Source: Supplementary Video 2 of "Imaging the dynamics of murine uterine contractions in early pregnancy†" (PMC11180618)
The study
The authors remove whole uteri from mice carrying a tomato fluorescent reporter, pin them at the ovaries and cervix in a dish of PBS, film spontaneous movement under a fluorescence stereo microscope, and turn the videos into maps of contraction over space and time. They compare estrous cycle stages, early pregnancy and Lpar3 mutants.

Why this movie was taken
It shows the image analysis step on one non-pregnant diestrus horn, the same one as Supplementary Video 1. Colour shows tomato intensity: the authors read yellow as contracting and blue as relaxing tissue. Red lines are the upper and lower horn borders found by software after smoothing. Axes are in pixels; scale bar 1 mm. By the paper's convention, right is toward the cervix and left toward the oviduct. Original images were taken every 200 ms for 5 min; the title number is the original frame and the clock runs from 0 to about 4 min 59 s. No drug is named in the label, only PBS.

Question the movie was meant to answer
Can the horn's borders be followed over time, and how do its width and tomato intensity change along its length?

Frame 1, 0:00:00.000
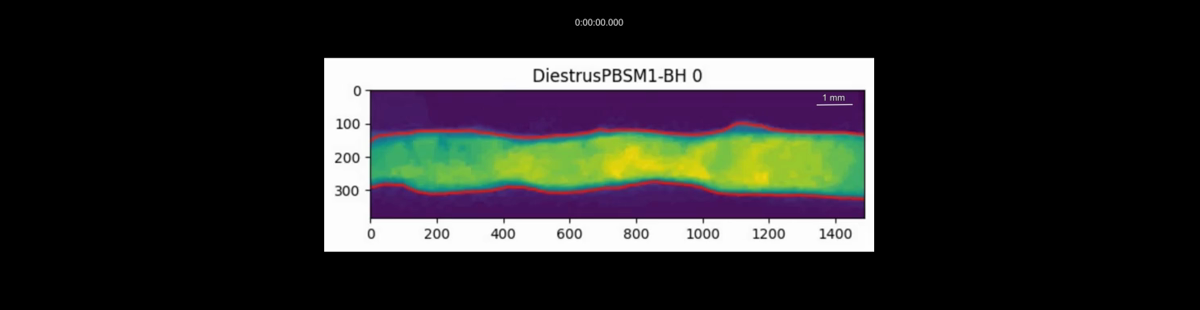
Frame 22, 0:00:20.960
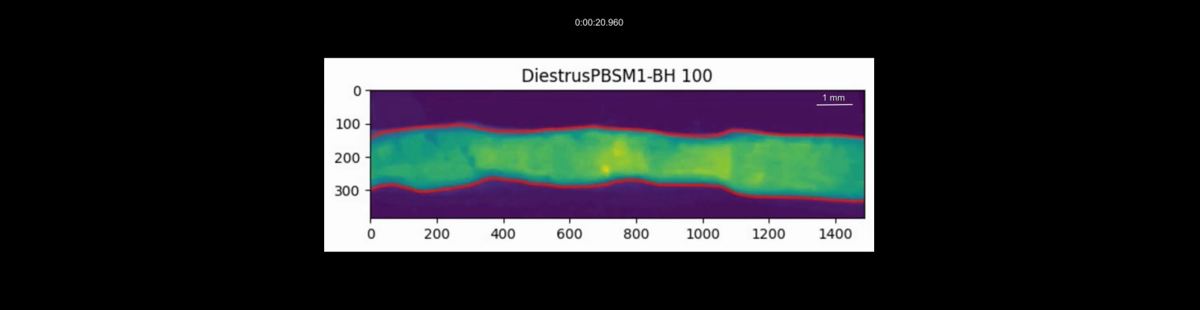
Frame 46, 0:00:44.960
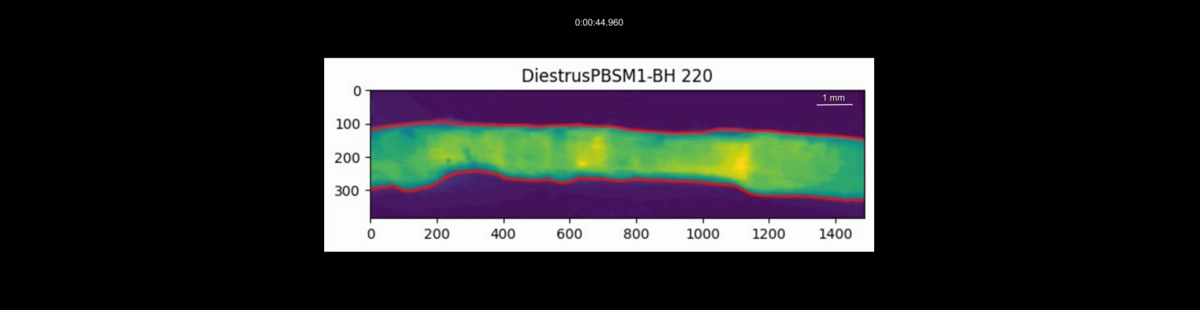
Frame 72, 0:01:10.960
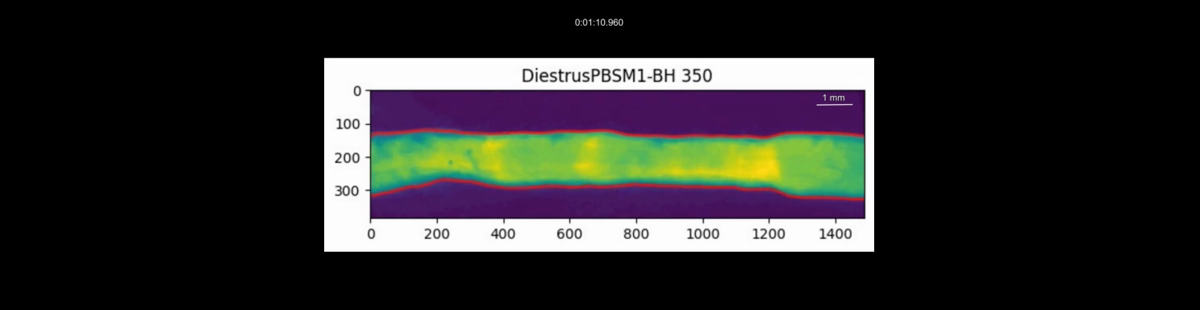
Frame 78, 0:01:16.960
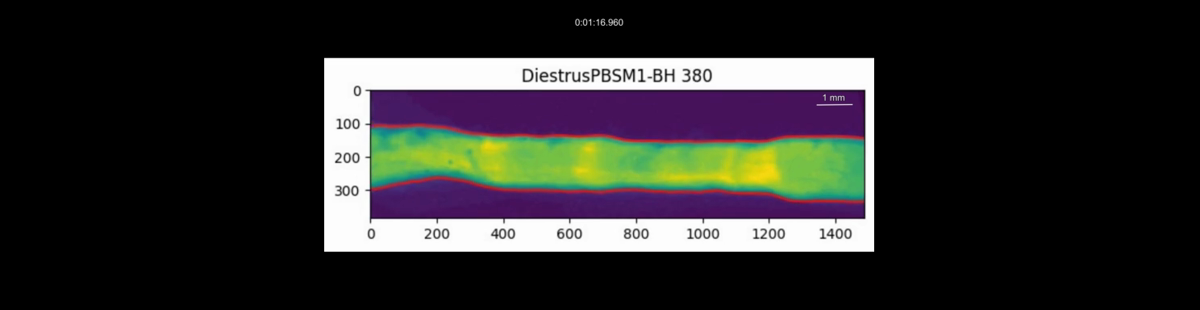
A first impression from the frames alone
Very slow contraction fronts travel both ways, stall, and leave the muscle short. Seen: narrowing edges creep at about 0.02-0.08 mm/s, some toward the cervix and one toward the oviduct. They move relative to wall notches, stop partway, and the tissue behind stays narrow for many seconds. From other work, electrical waves in the non-pregnant rat uterus run at 1.6-5.4 mm/s (cited in the notes), so these are not simple single conducted waves. Inference: stepwise recruitment by repeated bursts, a slow chemical or stretch signal, or gradual mechanical yielding. Stalling without immediate relaxation suggests that spread and maintenance of contraction are controlled separately.

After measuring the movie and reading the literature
Slow contraction edges really cross the uterus wall
In one resting-phase (diestrus) mouse uterine horn kept in a dish, four narrow zones spread along the wall at about 0.02-0.03 mm per second, in both directions, and three of the four then stopped and stayed narrow for tens of seconds; the source paper already plots these slow edges.

The muscle of this diestrus horn does not contract as one quick travelling ring. Narrow zones begin at separate places and enlarge slowly. I measured this in Supplementary Video 1, the plain recording of the same horn, because Video 2 repeats nearly every second frame.

The main worry was that the whole wall slides. It does, by up to about 70 px in the first 70 s. In wall-fixed coordinates the fronts remain in 4 of 4 named zones. The cervical front advances 2.2 mm at 0.030 mm/s while neighbouring notches move slightly the other way, and three thresholds plus the authors' red lines agree. The other edges advance at about 0.02-0.03 mm/s, some toward the cervix and some toward the oviduct.

Several results narrow the claim. Nearly a third of the waist's visible travel is wall sliding, and the waist retreats within about 15 s instead of holding. So 3 of 4 zones hold, and two of those shrink slowly. Weaker mid-horn bands move faster, about 0.058 mm/s in camera view. The two estrus horns show almost no comparable narrowing, but that is 0 of 2 at a different stage, and there is no second diestrus movie.

The cause is untested. The held cervical zone ripples about five times more than quiet wall, which hinted that each burst pushes the front onward. That prediction failed: front speed did not follow the ripples beyond shifted controls, and ripple speed could not be fixed. Gradual recruitment is still my preferred reading, at about even odds. Yielding or fluid displacement is open, because tissue ahead of the cervical front widens before it narrows. Separate control of spread and maintenance is not shown. The electrical contrast is also smaller than first stated: rat diestrus events run at 0.57 mm/s, about 20-fold faster, across species and methods.

The finding is in the source paper. Fig. 2E maps this horn and plainly shows three of the fronts, as does Supplementary Fig. 2. Fig. 4B shows two more, in another diestrus horn. Supplementary Table 1 gives median diestrus velocities that read as 0.026-0.035 mm/s, and the text says contractions have many origins and go both ways. What I add, for one horn, is the wall-fixed check and the hold-or-retreat count. A caution follows, as inference: velocity is read by hand from map lines, and many such lines are wall marks sliding, so that metric can mix sliding with spread.

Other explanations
(a) Carried tissue: excluded as the whole cause for the wall-tracked advances, but explains nearly a third of waist travel and the late ring travel; 3%.
(b) Edge-finding or video artefact: raw video, three thresholds and the red lines agree for the cervical front; 2%.
(c) Mechanical yielding or fluid displacement: tissue ahead widens before narrowing (147->152 px at position 960; bulge ahead of the waist). Not excluded; 30%.
(d) Slow chemical signal: fits the speed, no direct evidence; 10%.
(e) One fast electrical wave with slow mechanics: wall points along the cervical front narrow one after another over about 70 s, which argues against it, but electrical activity is unseen; 5%.

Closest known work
Nearest: PMC11180618 (source, opened): same horn, same fronts plotted, same speed range, both directions. Left over: the wall-fixed check and the hold/retreat count in one horn. PMC12949145 (opened in passages): rat diestrus electrical events 0.57 mm/s, about 20-fold faster; other species, in vivo, electrical. PMC10973447 (opened in passages): non-pregnant rat 5.37 and 1.59 mm/s, the first reader's comparison. PMC6882407 (opened in passages): pregnant rabbit contraction patches without a fixed pacemaker. PMC4199482 (opened in passages): model of limited burst regions recruited by stretch; mechanism lead only. Dodds and colleagues' mouse video papers (cited) were not opened and may already report fronts like these.

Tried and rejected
First notch seeds hopped between features and were replaced. Ripple speed and direction: slope search gave 0.05-0.28 mm/s and the quiet control scored equally (0.67 vs 0.68), so no speed is claimed. Ripple-to-front coupling: negative. Linear fit to the left edge of the mid-horn zone found no steady advance (r 0.02); that edge mixes several bands. Estrus movies as absence controls: consistent, but other stage, other horns, no wall tracking. Literature searches gave no direct match for a mechanical front with ripples.

